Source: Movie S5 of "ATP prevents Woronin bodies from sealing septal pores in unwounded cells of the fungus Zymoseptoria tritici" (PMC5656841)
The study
Woronin bodies (WBs) are small peroxisome-derived organelles that can plug the pores in the septa between fungal cells. The authors use electron microscopy, live imaging, laser wounding and inhibitors in this wheat pathogen to study where WBs are and how they behave.

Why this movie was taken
It is part of the basic description of WBs in living cells, before the wounding experiments; no wounding or drug is mentioned for it. The cells express ZtHex1-eGFP, a major WB protein fused to green fluorescent protein, shown here in greyscale as a single panel (label "ZtHex1"). Whether this strain also carries the red plasma membrane marker mCherry-ZtSso1 is not stated; no red channel is shown. Labels in the first frame point to septum-associated WBs and to one cytoplasmic WB. The printed clock (seconds and milliseconds) runs from 00.000 to 06.607 over 45 frames, about 0.15 s apart. Scale bar 3 µm.

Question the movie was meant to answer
How do the labelled septum-associated and cytoplasmic WBs behave over a few seconds, and does either change position?

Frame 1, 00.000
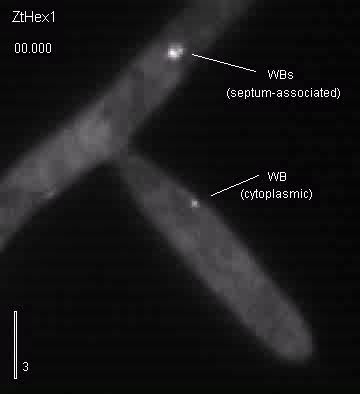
This hypha of *Z. tritici* and its side branch appear intact, with Woronin bodies (WBs) in two situations: a group held at a septum and a single one in the branch cytoplasm. Septa divide the hypha into cells but keep a central pore open, so cytoplasm and its contents can be shared. The cost is that one ruptured cell could drain its neighbours. In other filamentous ascomycetes, Hex1 is imported into peroxisomes and self-assembles into a dense core, which buds off as a WB that can be swept into the pore after injury; many species also tether WBs near septa in readiness.

ZtHex1-eGFP reports these cores. The septal signal is much brighter and broader than the branch spot, consistent with several WBs clustered together, and lies near the middle of the hypha's width, where a pore would be expected; the septum itself is unlabelled. The lone WB lies close to the branch's cell edge, and a fainter, unlabelled spot at the edge of the main hypha may be another. The weak diffuse signal is probably unimported fusion protein plus autofluorescence.

One frame cannot show mobility. The coming seconds test whether septal WBs are anchored, and whether the cytoplasmic one stays put, jiggles by diffusion or travels directionally.

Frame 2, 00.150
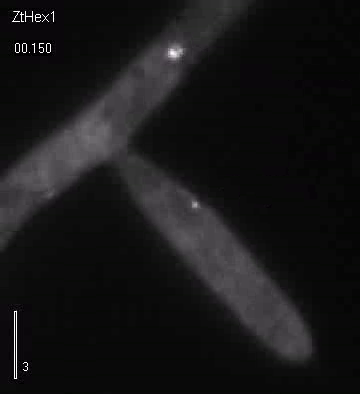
Neither WB population visibly relocates in this first 0.15 s. The septal cluster keeps its place and its brightness, and the branch WB stays beside the cell edge, with an apparent shift of well under 0.1 µm that is too small to separate from frame-to-frame flicker. The fainter spot at the edge of the main hypha also holds its position.

The interval is short, but it does exclude some behaviours. Motors in other fungi carry organelles at roughly 1–3 µm/s, which would move a WB about 0.15–0.45 µm here, so the branch WB is probably not in a fast microtubule-based run at this moment. Nor is there any sign of cytoplasm surging towards the septal pore, as would be expected if a neighbouring cell had burst. Slow diffusion in crowded cytoplasm could produce equally small steps, so this stillness does not yet show that either population is tethered.

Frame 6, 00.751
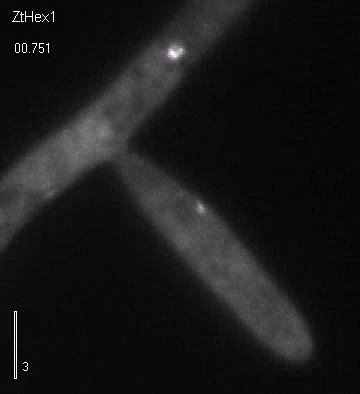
The branch WB is mobile: it has moved about 0.3 µm towards the branch tip in 0.6 s, staying close to the cell edge, while the outlines of the branch and the main hypha hold still. It crept slowly at first, then covered more than half of that distance in the last 0.15 s, at about 1 µm/s. This WB is therefore not firmly tethered to the cortex at its starting point. Thermal diffusion could still produce a displacement this small, although the steps so far all lead tipward. A motor or a moving organelle carrying it along is also possible, and only a longer track can separate these.

The septal WBs keep their positions over the same interval. Their signal has a bright part and a smaller lobe that hold the same arrangement, which supports a cluster of more than one WB. Holding still while a WB in the same hyphal system moves suggests local retention at the septum, probably by a tether, though this movie cannot identify one.

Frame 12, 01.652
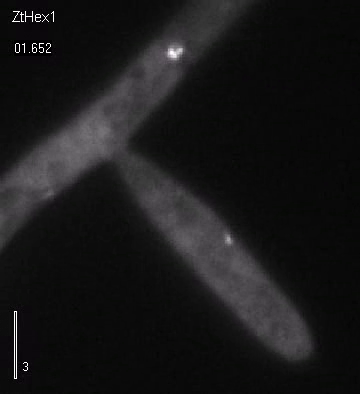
The branch WB makes a directed run, travelling about 1.9 µm towards the branch tip in 0.9 s. It pauses until about 00.90, starts slowly, reaches roughly 3.5–4 µm/s between 01.05 and 01.35, then slows to about 2 µm/s. At 01.20 it is drawn into a streak along its path, as expected when an organelle moves that fast during one exposure. Diffusion, left open earlier, is now unlikely, because it would give much smaller steps that often reverse.

The path runs close along the cell edge, which fits transport on a cytoskeletal track, probably a microtubule. A motor could pull the WB directly, or the WB could ride on a moving endosome, as some peroxisomes do in other fungi. Local cytoplasmic flow is not fully excluded.

The septal WBs stay within about 0.1 µm of their starting position, with only slight changes among the lobes of the cluster. This strengthens the case for local retention there.

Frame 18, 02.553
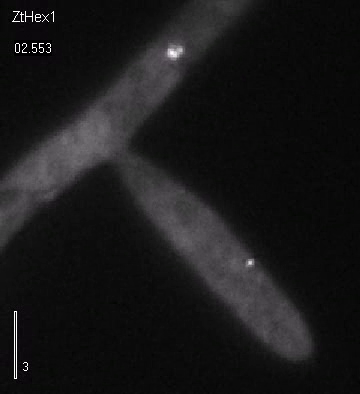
The branch WB continues its run towards the branch tip for another 1.4 µm, bringing its total to about 3.6 µm without a visible reversal. It holds close to 2 µm/s until about 02.25, then slows to roughly 0.7 µm/s by 02.55, still more than 4 µm from the tip, so it has not run out of cell.

The sustained pace fits motor transport. In *Z. tritici* itself, early endosomes labelled with Rab5 move tipward at about 2.2 µm/s, and their movement stops when microtubules are depolymerised (PMC4502447). In *Ustilago maydis* such endosomes carry peroxisomes along (PMC5176036), so the WB may travel similarly. The slowing could be a motor detaching, an obstacle or the end of a track. Bulk flow is now less likely, because a darker, probably vacuolar region in the branch stays put as the WB moves on.

The septal WBs remain in place; the small changes among their lobes are consistent with wobbling within a retained cluster. The faint spot at the main hypha's edge also stays where it was: it is clear until about 02.40 and then dims by 02.55, perhaps through focus. If it is a WB, it is not one that travels.

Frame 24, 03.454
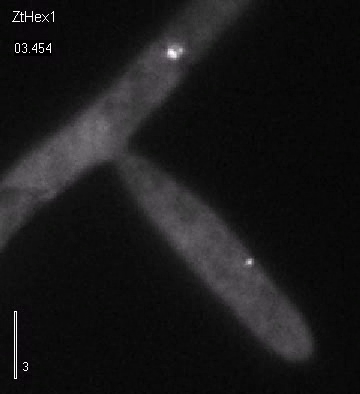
The branch WB has stopped, so its run ended in a pause nearly 5 µm short of the branch tip. Over 0.9 s it only wavers by about 0.1 µm beside the cell edge: it edges tipward until about 02.85, then drifts back, with almost no net displacement. Run followed by pause is common for motor-driven organelles. The motor may have detached or stalled, or the WB may have left a moving carrier, but these look alike here. Such small movements fit jiggling in crowded cytoplasm or a loose hold on the track or cortex.

The septal WBs also stay put, with the main lobes of the cluster keeping their arrangement. The branch WB's pause shows that brief stillness is not proof of tethering, since a mobile WB can look equally fixed for about a second. The case for retention at the septum therefore rests on the cluster staying in place throughout the 3.5 s so far, while the branch WB both ran and paused.

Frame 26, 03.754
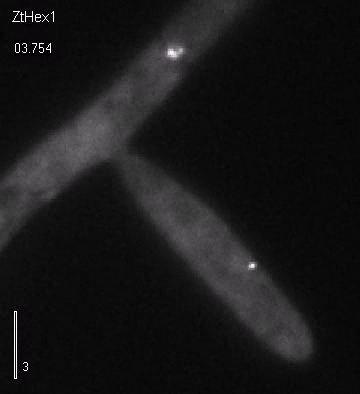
The branch WB is edging tipward again, so its pause may be ending. It gains about 0.2 µm in 0.3 s along the cell edge, in two similar steps (roughly 0.7 µm/s on average). Much of this only regains the ground lost in the backward drift: the WB ends less than 0.1 µm beyond the furthest point it had reached during the pause. The movement resembles the slow creep before the earlier fast run, which could mean that a motor, or a moving carrier such as an endosome, is re-engaging. Two small steps of this size could equally be more of the same wavering, however, so a restart is only a possibility until the WB covers more ground.

The septal WBs do not follow. Their bright lobe and smaller neighbour look slightly less separate now, but the cluster stays in place, as expected if its members can wobble a little while being held near the septum.

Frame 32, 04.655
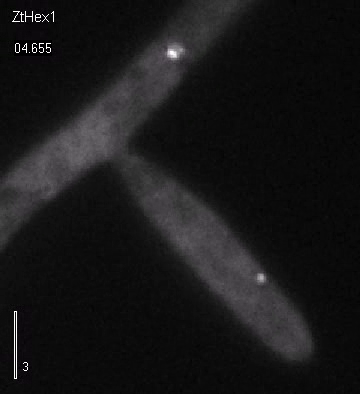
The branch WB has resumed tipward transport, but only after a further hesitation. It stays nearly still until about 04.05, so the small advance in the last note was not yet a sustained restart. It then takes four successive tipward steps, covering about 0.7 µm in 0.6 s at roughly 1.1 µm/s, the last step the longest. A second run in the same direction, again along the cell edge, favours renewed motor engagement on a polarised track over diffusion. It is slower than the first run, perhaps because of drag, fewer engaged motors or a different carrier. The WB also dims and looks broader as it moves, probably because its path shifts slightly in depth, so the true speed may be somewhat higher. It still has about 4 µm of branch ahead.

The septal cluster stays in place. Its smaller lobe becomes less distinct, which fits WBs shifting in depth or wobbling within a retained group; none visibly leaves.

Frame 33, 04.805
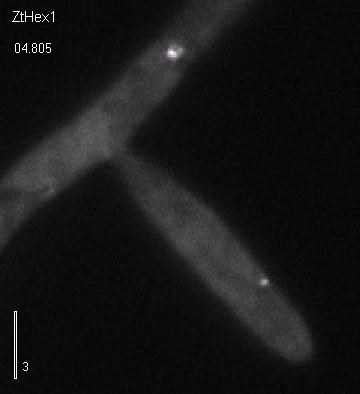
The branch WB is still in its second tipward run, adding about 0.2 µm along the cell edge in 0.15 s (roughly 1.5 µm/s). That is slightly faster than this run's average but below the first run's peak. A fifth consecutive tipward step makes a chance sequence of diffusive steps less likely and fits continued motor transport, either directly or on a moving carrier such as an endosome. The WB now looks a little more compact, which fits the earlier broadening being a temporary change in depth rather than a change in the organelle.

The septal WBs do not move with it: the bright lobe and its dimmer neighbour keep their places, again supporting local retention. The faint spot at the edge of the main hypha looks slightly sharper here, and it is still where it was at the start, within about 0.2 µm. It is too weak to identify as a WB, but whatever it is, it has not travelled.

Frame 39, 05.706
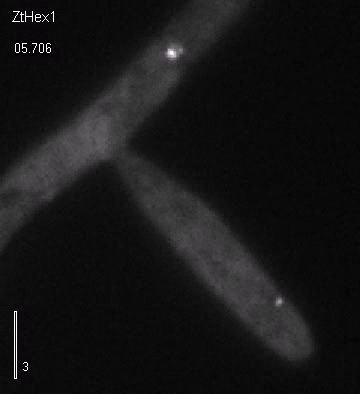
The branch WB keeps up its second run, gaining about 1.1 µm towards the branch tip in 0.9 s. Every step is tipward, but the pace varies: roughly 0.9 µm/s until about 05.25, about 1.7 µm/s until 05.55, then slightly slower. Speed changes without reversal are expected of a motor pulling through crowded cytoplasm under varying load, or of a carrier hauling the WB. At nearly 6 µm in total with no sustained backward movement, the track is probably polarised. In *U. maydis*, kinesin-3 moves endosomes towards microtubule plus ends, which point to the tip in the apical part of the cell, so a kinesin is plausible but untested here. The WB has slightly less than 3 µm of branch left and is still moving.

The septal WBs stay at the septum. The bright lobe shifts by less than 0.1 µm, while the smaller lobe remains in place but dim, at its faintest so far relative to its neighbour. A WB tilting or drifting slightly out of focus on a loose hold would look like this, because a WB that had left should have appeared elsewhere, and none does.

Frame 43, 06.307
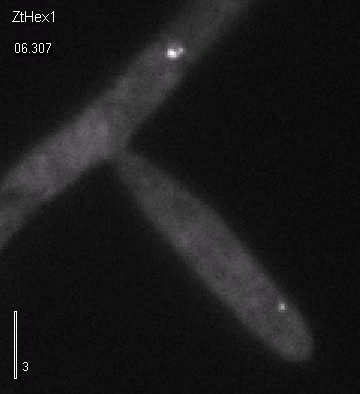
The branch WB's second run dies away. Over 0.6 s the organelle gains only about 0.3 µm tipward, creeping at roughly 0.5 µm/s until about 06.15 and then showing no clear advance. This is well below the 1–1.7 µm/s of the run, and the WB stays compact, so the slowing is unlikely to come from a shift in depth. About 2.6 µm of branch still lies ahead, so, as in the first pause, it has not reached the end of the cell. A motor may be detaching or stalling, an obstacle may be in the way, or a moving carrier may have slowed or released the WB; a single step without movement cannot yet establish a full pause.

The septal WBs remain at the septum, with the bright lobe within about 0.1 µm of its earlier position. The smaller lobe is clearer at the end, which again fits wobble or a small depth change among retained WBs, with none leaving.

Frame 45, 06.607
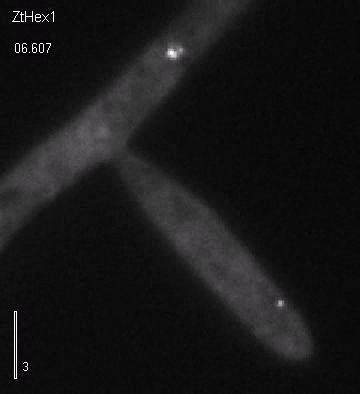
The branch WB has ended its second run and slips back about 0.2 µm from the branch tip, in two small steps along the cell edge. Its speed, roughly 0.6 µm/s, and the short distance resemble the backward drift in the first pause, so a loosely held or released WB jiggling in crowded cytoplasm is the simplest reading. A brief pull by an opposing motor such as dynein is possible, but two steps cannot show it.

The septal WBs again stay in place, with both lobes visible. Over 6.6 s, the branch WB moved about 6 µm net tipward in two runs separated by a pause, while the septal cluster only wobbled by about 0.1 µm. The movie therefore shows one mobile cytoplasmic WB and a septal group that is probably tethered. It does not identify the tether, the motor or the track, nor show whether the septal WBs leave the pore open; inhibitors and wounding can test these points.

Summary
Septal pores let hyphal cells share cytoplasm but expose them to a neighbour's rupture. In other ascomycetes, Hex1-cored Woronin bodies (WBs) derived from peroxisomes plug those pores after injury. In this apparently intact hypha, ZtHex1-eGFP shows WBs held at a septum and a lone WB travelling in a side branch.

The branch WB crept tipward by 00.751. It then ran about 3.3 µm between roughly 00.90 and 02.55, at about 3.5 µm/s over its fastest 0.3 s and near 2 µm/s for most of the rest, before slowing. It paused until about 04.05, apart from small wavering, and resumed a slower run at about 1–1.7 µm/s. That run faded near 06.15, and the WB slipped back about 0.2 µm by 06.607, some 2.6 µm from the branch tip. Such directed runs fit motor transport, directly or on a carrier, better than diffusion. In *Aspergillus nidulans*, WBs make long runs at about 1.7 µm/s by riding on early endosomes (PMC9882315), and *Z. tritici* early endosomes move at about 2.2 µm/s (PMC4502447).

The septal cluster wobbled by about 0.1 µm or less throughout, probably because a tether holds it near the pore; Lah proteins do this in related fungi (PMC5345055). Neither motor nor tether was visualised.

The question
The cytoplasmic WB changes position and the septum-associated WBs do not. The movie answers this clearly for these WBs. From 00.000 to 06.607 the branch WB moved about 6 µm net tipward; 01.652 catches its first run, 03.754 a near-stationary period and 04.805 its second run. Over the same frames the septal cluster kept its place and no WB visibly left or joined it.

The cause is answered only partly. Retention at the septum and motor transport are inferences. One hypha and 6.6 s cannot show how common either behaviour is, how long septal WBs stay, or whether the pore is open.

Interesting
The two runs differ about twofold in peak speed. This could reflect different motors, carriers or loads, or movement in depth. I am confident of the difference but not its cause. Imaging WBs with labelled microtubules and early endosomes, then inhibiting microtubules or kinesin-3, would test it.

The two septal lobes lie about 0.4 µm apart, more along the hypha than across it. WBs might be held on both sides of the septum, guarding either cell. Confidence is moderate: the septum is unlabelled here, but the reconstruction in Movie S1 shows WBs on both faces of one septum, and several hyphae in Movie S7 have two similarly spaced spots stacked along the hypha before the cells collapse. A plasma membrane marker in this hypha would settle it. The smaller lobe faded by roughly 40% relative to the bright one by 05.706 and partly recovered by 06.307, without moving, probably through a change in depth on a flexible hold; z-stacks would test that.

Two faint spots stay in place while the branch WB travels: one at the main hypha's edge, and one inside the main hypha beside the branch base, visible at about 00.45–01.65 and again at 06.31–06.61. They could be out-of-focus WBs or peroxisomes containing little ZtHex1, or autofluorescence. Confidence is low; a peroxisomal marker, z-stacks and an unlabelled control strain would separate these.

